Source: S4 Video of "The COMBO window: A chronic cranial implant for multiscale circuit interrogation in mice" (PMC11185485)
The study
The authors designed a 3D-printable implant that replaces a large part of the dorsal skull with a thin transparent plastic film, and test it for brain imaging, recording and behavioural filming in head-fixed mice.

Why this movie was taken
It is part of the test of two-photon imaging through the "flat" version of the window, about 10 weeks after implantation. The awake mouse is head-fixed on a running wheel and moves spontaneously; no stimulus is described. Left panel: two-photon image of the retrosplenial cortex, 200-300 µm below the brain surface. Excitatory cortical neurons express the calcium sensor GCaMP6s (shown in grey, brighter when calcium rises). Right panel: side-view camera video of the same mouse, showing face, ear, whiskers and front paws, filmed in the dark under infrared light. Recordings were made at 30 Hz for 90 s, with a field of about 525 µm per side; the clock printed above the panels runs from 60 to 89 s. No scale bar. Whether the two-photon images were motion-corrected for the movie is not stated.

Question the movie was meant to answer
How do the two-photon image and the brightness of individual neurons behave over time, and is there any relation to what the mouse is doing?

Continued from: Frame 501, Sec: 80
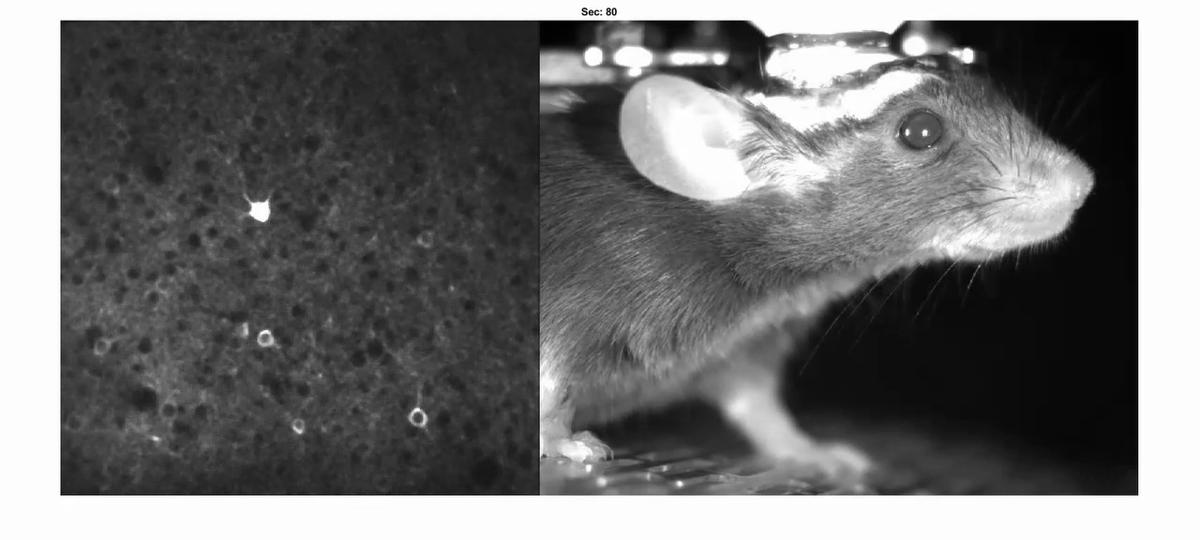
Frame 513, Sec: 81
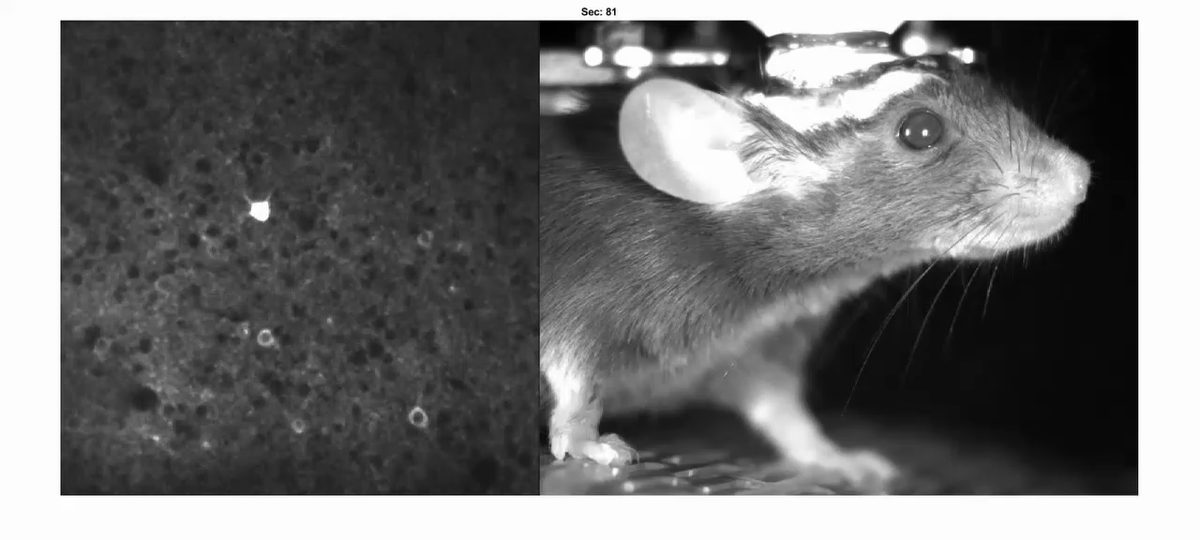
The ring-shaped retrosplenial neurons that were active at rest are losing signal, which fits calcium being cleared after their firing slowed. The central ring dims gradually over about half a second, and the two lower rings also fade, more clearly near the end. The gradual fall looks more like GCaMP6s decay than a sudden jump in focus. Yet the brilliant neuron's dendrites also become fainter and some nearby dark gaps lose contrast, so a slight depth change probably contributes. Its soma and the large dark gap stay in register.

The mouse briefly breaks its stillness while keeping both paws planted. The paws slide forward together, as in the earlier pushes, while the nose retracts and the whiskers swing forward; the nose then extends, and a second facial retraction begins.

No clear new somatic transient accompanies this push, though the sensor's lag could hide a late one. Because the staggered stance persists while the rings fade, a sustained postural signal becomes less likely. Calcium left from the stop is also unlikely, since these cells rose well after it; a passing bout of firing at rest, spontaneous or driven by something not visible here, fits better.

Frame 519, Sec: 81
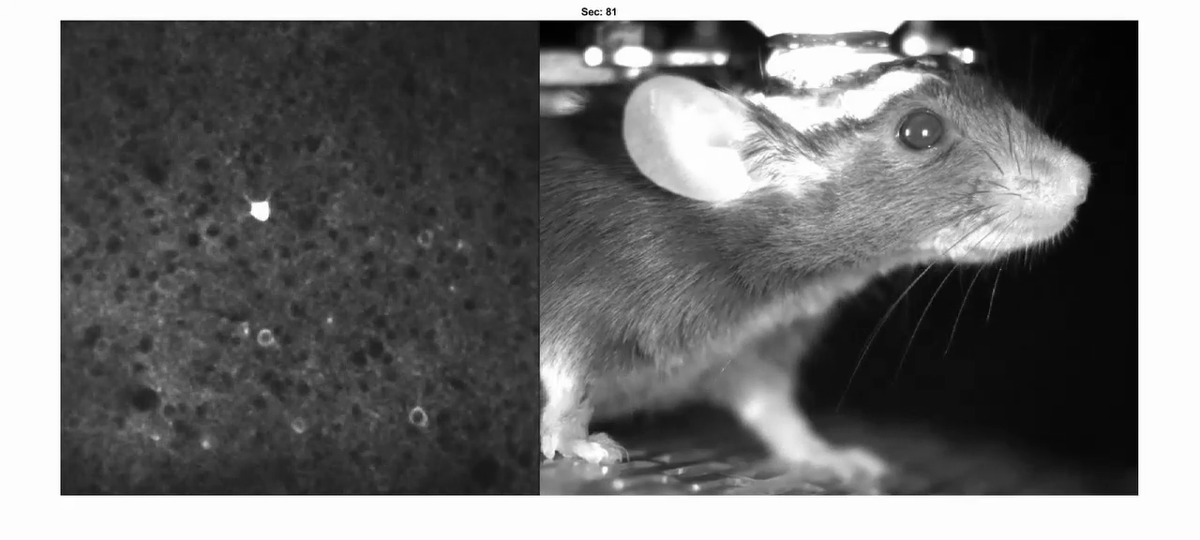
The mouse finishes its small push and resettles. Within about a tenth of a second, one last quick facial retraction throws the whiskers forward and up, then they fall back. Both planted forepaws and the marks on the wheel travel backward together under the body and stop. Neither paw lifts, so this looks like the return phase of the push, with the wheel carrying the paws back as limb force relaxes, rather than a step.

The retrosplenial neurons barely respond on this timescale. The central and lower rings keep most of their remaining signal, as expected for GCaMP6s, which holds calcium far longer than this movement lasts. A small bright point, perhaps a process, appears beside the upper ring in the last frames, but it is too brief and faint to call a transient. The brilliant neuron and surrounding dark gaps stay in register, so the twitch causes no visible lateral displacement, with or without correction.

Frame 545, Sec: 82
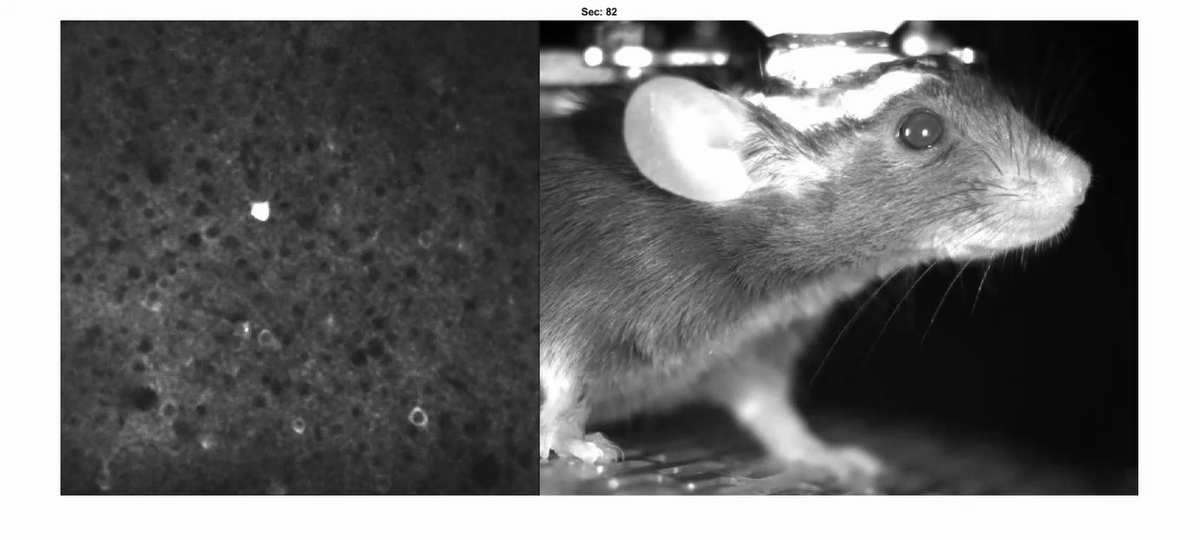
While the mouse rests, the retrosplenial neurons stop behaving as a group: some go on losing signal and others fire again. The central ring drops to a faint outline and the upper ring nearly disappears, as calcium is cleared. The lower ring on the field's far side, which had been fading, turns and climbs again by roughly half, and the small point beside the central ring doubles. Opposite changes in neighbours while the surrounding gaps stay in register favour new calcium entry in these two. The point is a lasting structure, probably a process or a small soma cut across. A second point beside the upper ring has also persisted, so it was not flicker.

Both rises develop half a second or more after the last push ended, while the paws are planted on a still wheel and the whiskers ease slowly backward. Delayed recruitment by that push is possible, but spontaneous firing at rest fits as well. The brilliant neuron's dendrites have vanished, and a faint branched profile emerges near the edge below the large dark gap, so a small depth change or tilt of the tissue may add to the uneven picture, even though lateral registration holds.

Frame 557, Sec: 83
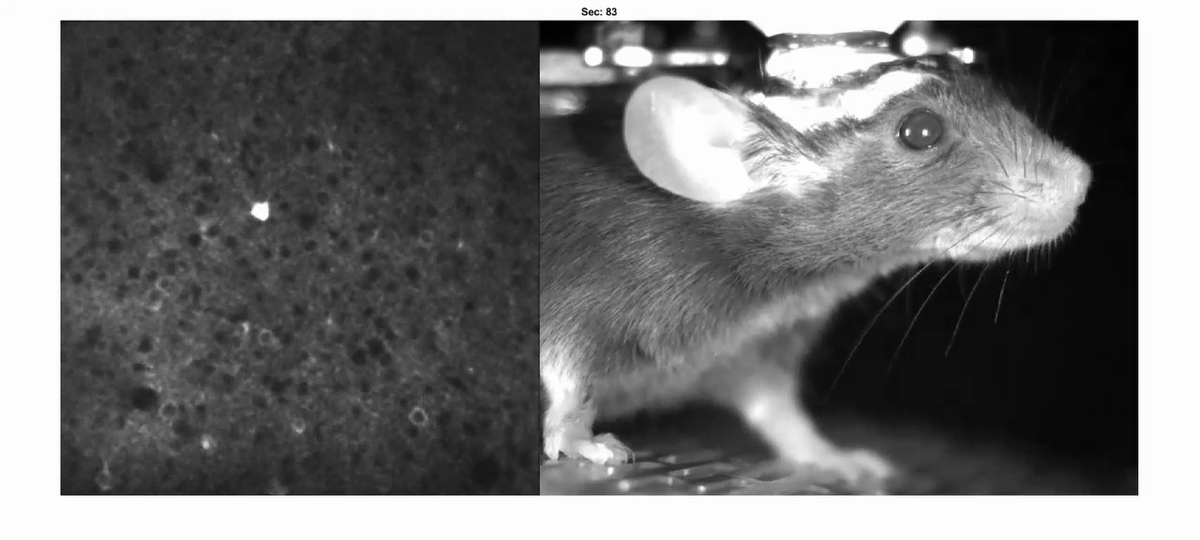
The last bright ring-shaped neuron of the resting ensemble is now losing its signal too. The lower ring on the field's far side dims steadily over about half a second to a moderate outline, and the small lower ring and the bright point beside the central ring fade with it. This gradual fall fits a cell clearing calcium from GCaMP6s after its second burst. The brilliant neuron and large dark gap hold their places.

Meanwhile the mouse makes another two-paw push. Both planted paws slide forward at once, then drift back more slowly with the wheel and do not fully return, while the whiskers sweep forward and fall back. Around the push, the two sites that first flared together after the second push brighten again: the soma-sized patch rises briefly and weakly, and the compact soma near the edge climbs more slowly. The patch starts to rise at about the moment of the push, and the averaged image cannot order the two events. Their joint return beside a similar movement makes chance less likely, but they stayed quiet or changed little with other pushes. The ring-shaped resting cells are not recruited. Small postural pushes are therefore at most an unreliable drive, for a few cells only.

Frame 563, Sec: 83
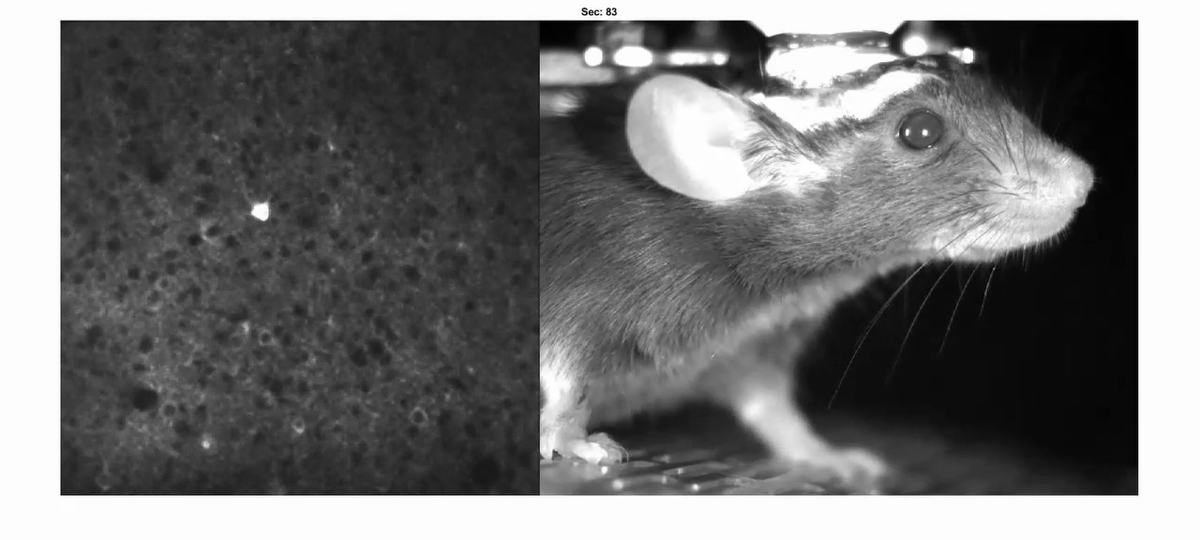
The mouse is settling out of its last push. Over about a quarter of a second both planted paws drift slightly backward while the nose extends and the whiskers ease back. No limb lifts, so this looks like the passive tail of the push, with the wheel rolling back as limb force relaxes.

The retrosplenial plane changes only slightly. The lower ring on the field's far side goes on dimming along the same smooth course as before, so continuing calcium clearance is enough to explain it, and the soma-sized patch that brightened around the push fades with it. The brilliant neuron's upper dendrite is a little clearer. A small depth shift as the body resettles, or calcium in the dendrite itself, could do that, and the change is near the limit of what the averaged image can show. The brilliant soma and large dark gap keep their lateral positions, and no soma shows a convincing new transient.

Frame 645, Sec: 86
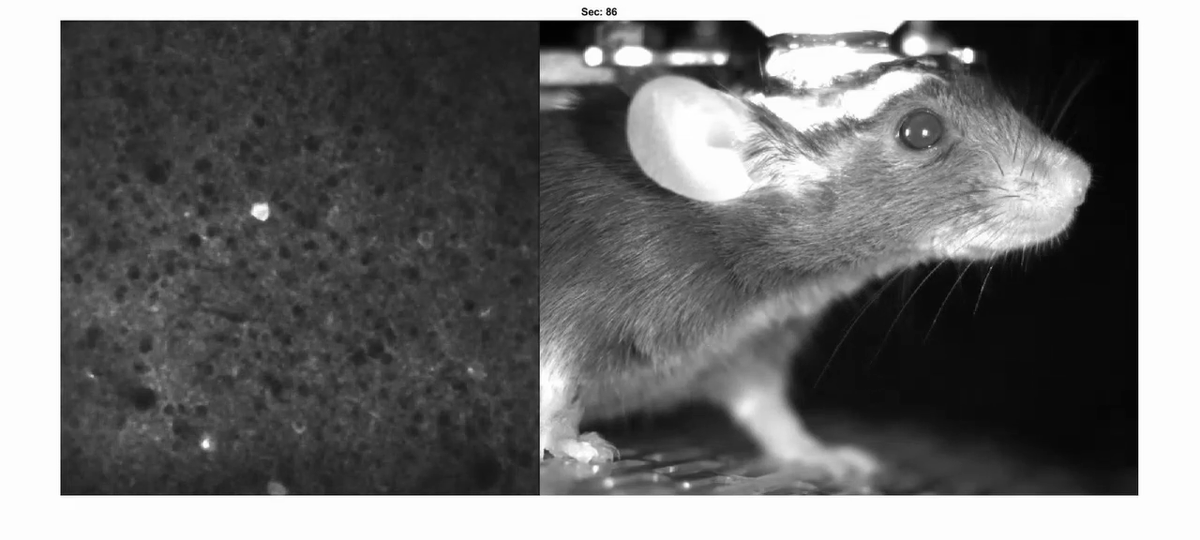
The retrosplenial neurons that were active at rest have lost their signal, but the population has not simply gone silent. The lower ring on the field's far side has vanished, the small lower ring is only a faint outline, and the point beside the central ring has gone; three seconds is enough for GCaMP6s to decay once firing stops. Meanwhile other cells took brief turns: a weak ring appeared and faded across the field, and another at the field's far edge flared and decayed within about a second. The compact soma near the edge has been climbing for over a second and is now bright. All of this happened with the paws planted and the wheel nearly still, so sparse firing continues without a push.

The brilliant neuron has again lost its dendrites and its soma is less evenly filled, and the soma cut by the nearest field edge, dim after the last push, is bright again. A small depth shift therefore may contribute.

The mouse keeps its staggered stance, but its nose and whiskers make small repeated movements that become stronger, probably whisking coupled to sniffing. The compact soma rose as they built up, though it holds level over the last half second, so no tight link shows, and GCaMP6s would blur any cycle-locked firing. The large dark gap stays in place.

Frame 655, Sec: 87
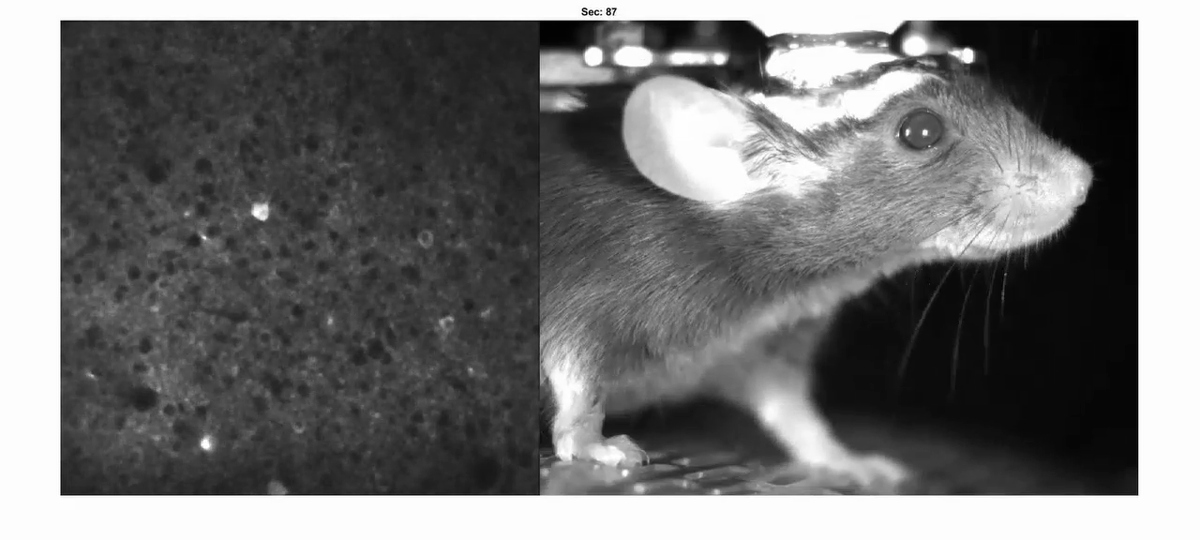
The mouse makes another two-paw push, and a few retrosplenial sites gain signal around it. Both planted paws slide forward quickly, hold, are thrust forward a second time, then slip partly back with the wheel. The whiskers come forward around the second thrust and return.

A small point near the brilliant neuron and a faint ring-shaped soma across the field sharpen almost with the push. That is early for GCaMP6s to report firing caused by the movement, so a slight depth change or earlier firing is likelier. A second ring below it emerges steeply from about a sixth of a second after the first thrust. This later rise is a better candidate for a calcium transient, and the compact soma near the edge, already bright, gains further at the same time. One pairing cannot tie either to the push.

The brilliant soma's outline has become more uneven and the small lower ring has faded, so the plane has probably shifted slightly. The dark gaps keep their lateral positions. Most neurons stay quiet, so any recruitment is sparse.

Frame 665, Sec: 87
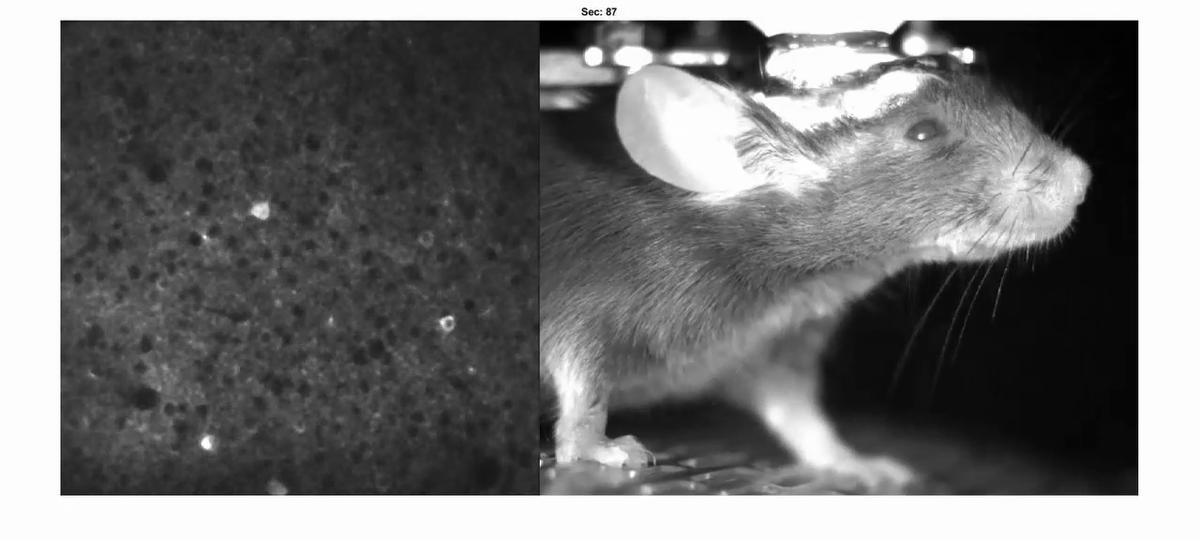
One retrosplenial neuron now shows one of the clearest single-cell transients of this rest period. The lower of the two rings across the field, already emerging after the last push, doubles to a bright ring within roughly a quarter of a second, then levels off. That profile fits a spike burst loading GCaMP6s with calcium while the nucleus stays sensor-free. The ring above it fades slightly meanwhile, so a depth shift may still contribute. The dark gaps keep their positions, and such a large rise in one cell favours real firing.

The mouse's whiskers flick forward, then fall back. Its eyelids begin to narrow and stay narrowed, a partial blink or squint not seen before, and the pinna draws back as both planted paws slide slightly forward, probably starting another push. The neuron brightens mostly before the lids narrow and the paws slide, so neither caused its rise. Delayed firing linked to the previous push, or spontaneous activity, remains possible.

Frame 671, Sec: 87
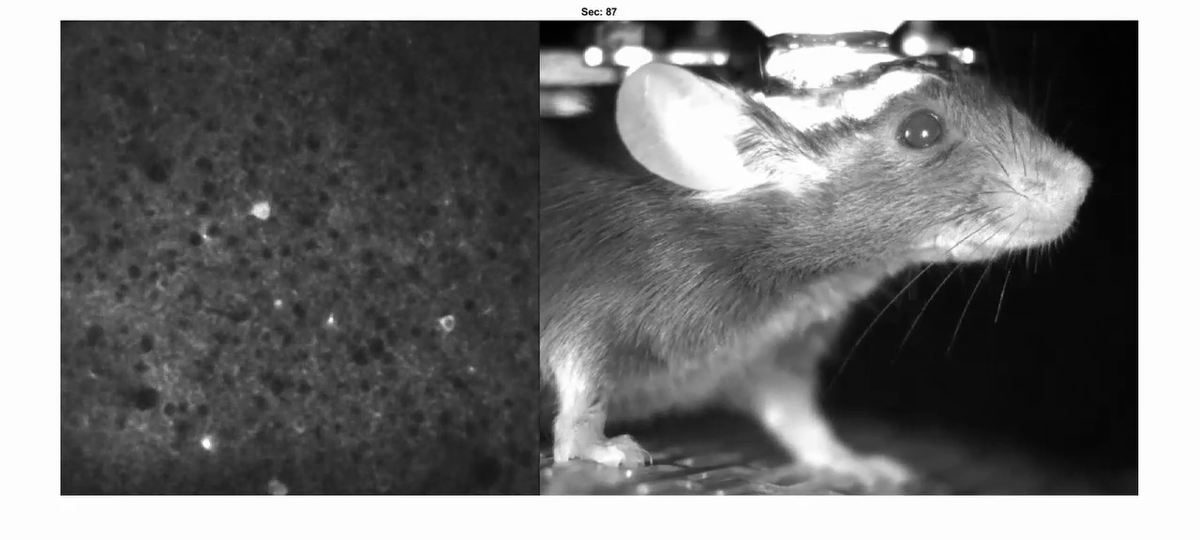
The mouse completes a blink. Its narrowed lids close to a slit, then spring open within a frame or so and widen further, and the whiskers sweep back as they reopen. Lids and whiskers moving together could reflect one brief facial motor command. Both paws shift only slightly, so the push I suspected did not develop.

In the retrosplenial cortex, the recently bright ring has passed its peak and begins to lose signal smoothly, a start that ordinary GCaMP6s decay can explain. Over the same frames two small points between it and the brilliant neuron emerge progressively. One is the wedge-shaped profile that was bright during the walk, so it is probably a neuron cut near its edge that is firing again; the other may be a process or the cap of a soma. Their steady climbs fit calcium entry. The field also shifts by a little under a micrometre around the push and blink, so a small accompanying depth change could add to the opposite changes. The averaged image cannot place any of them before or after the lid closure. The brilliant soma and dark gaps keep their places to within about a micrometre.

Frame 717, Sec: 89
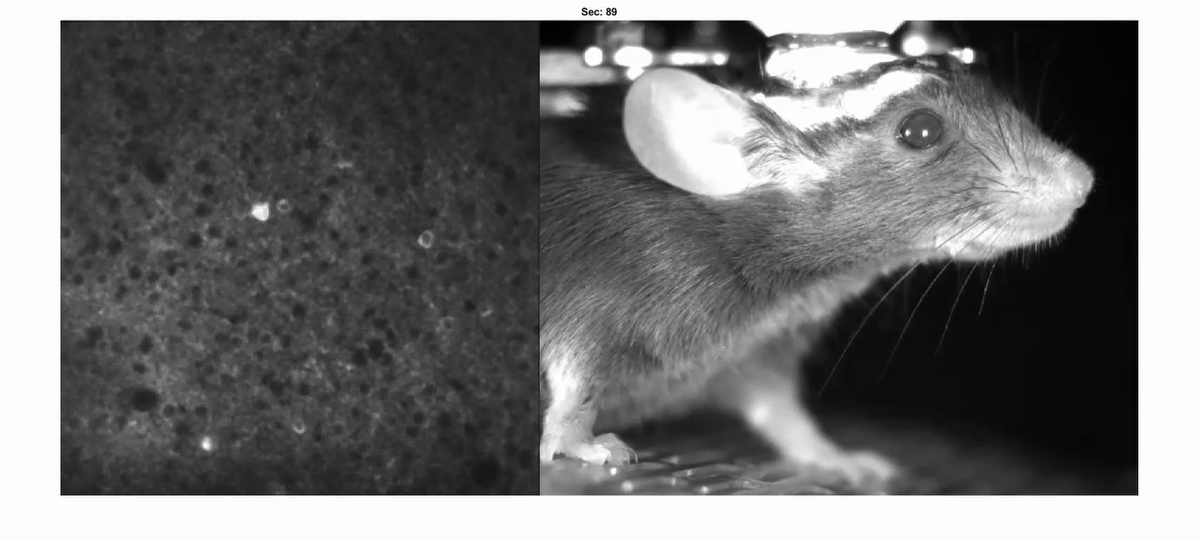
The sparse resting ensemble in the retrosplenial cortex turns over once more, without a new wheel push in the closely sampled final moments. The upper ring across the field has returned and a small lower ring is visible, while the lower ring across the field has faded to a trace and the small points near the brilliant neuron are gone. Within the last half second, a new ring emerges progressively beside the brilliant neuron, and the compact soma near the field's edge brightens as the upper and small lower rings dim. Staggered firing and calcium clearance, reported by GCaMP6s, could explain this, but a slight depth change remains possible. The brilliant soma and dark gaps keep their places.

The mouse's limbs are nearly motionless and its eye is open, the planted paws having crept back with the slowly rolling wheel since the last push. Its face is not quite still: the nose and whiskers make a small movement just as the new ring and the compact soma start to brighten. That pairing is too weak and too close in time to call a trigger, because the averaged image blurs their order. Activity at rest looks cell-specific and loosely coupled to behaviour at most.

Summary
Excitatory retrosplenial neurons report spiking through GCaMP6s, which rises over a few tenths of a second and here falls to half in roughly 0.5-1.3 s. The displayed image also behaves like a running average over about half a second, so sub-second order between firing and movement is blurred.

Between 60 and 66 s the mouse stands, making brief two-paw pushes with whisker movements. Two sites rise and fall together around 62 s, and a neuron with a curved dendrite flares near 63 s beside a different push. From about 66.2 to 77 s the mouse walks almost continuously, with strides of about 0.35 s. Many more cells become bright, in changing combinations, and the whole field brightens by about a tenth at its strongest. A few cells begin to rise up to a second before the first step.

After stepping ends the field takes about three seconds to return to its earlier level. Other ring-shaped neurons then rise at 79-80 s, while the limbs are still, so they report firing at rest and not a leftover of the run. They decay by 83-84 s, one of them after firing a second time. Pushes recur near 81, 83 and 87 s and a blink at 87-88 s; sparse, shifting activity continues to 89 s.

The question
The movie answers much of it. Lateral stability is clear: the field moves by less than 2 µm even during walking, although motion correction may contribute. Depth is less certain. The pattern of dark gaps, once aligned, matches itself less well between standing and walking than within either state, and recovers only in part afterwards, as a small depth change or local distortion would produce. Individual neurons brighten and fade separately, with smooth rises and decays that suit GCaMP6s.

Activity is related to behaviour at the population level: a count of bright profiles is about 12 per frame while standing at first, about 39 during walking and about 20 in the later rest. With one walking period this is an association, and depth change could inflate it. Single cells differ: some are bright only during walking, others only at rest. In other work in darkness, about 26% of excitatory retrosplenial neurons rose and about 17% fell with running speed (PMC7438634), which fits this mixture. Small pushes recruit few cells and not reliably.

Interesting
1. Walking and rest show different active neurons, and walking shows more of them. This could mean state-specific retrosplenial ensembles on top of a general arousal effect, or spontaneous turnover plus depth change. Confidence is moderate for the increase and low for fixed ensembles. Many run-rest cycles, with volumetric imaging and wheel speed compared against time-shifted data, would test it.

2. The brilliant neuron lacks the dark nucleus seen in ring-shaped cells and never falls silent. It is saturated for most of the movie, then loses about a third of its displayed brightness from 81 to 89 s, and even unsaturated it shows no dark nucleus. It may be overloaded with sensor; in cultured neurons, nuclear GCaMP accompanies disturbed calcium signalling and shorter neurites (PMC5904127). That it is unusual is fairly sure; the cause, and whether its late dimming is calcium or depth, is not. Lower excitation power, a nuclear marker and targeted recording could separate the possibilities.

3. Two separate sites, the compact soma near the field's edge and the soma-sized patch, peak together at 62.3 s, both rise around the start of walking, flare again during it and brighten weakly near the 83 s push. They also part company: the compact soma is dim for about three seconds of walking while the patch is active. They may share an input linked to body movement, or coincide by chance. Confidence is low to moderate. Many pushes with unaveraged imaging, and their correlation tested at rest and with movement accounted for, would decide.

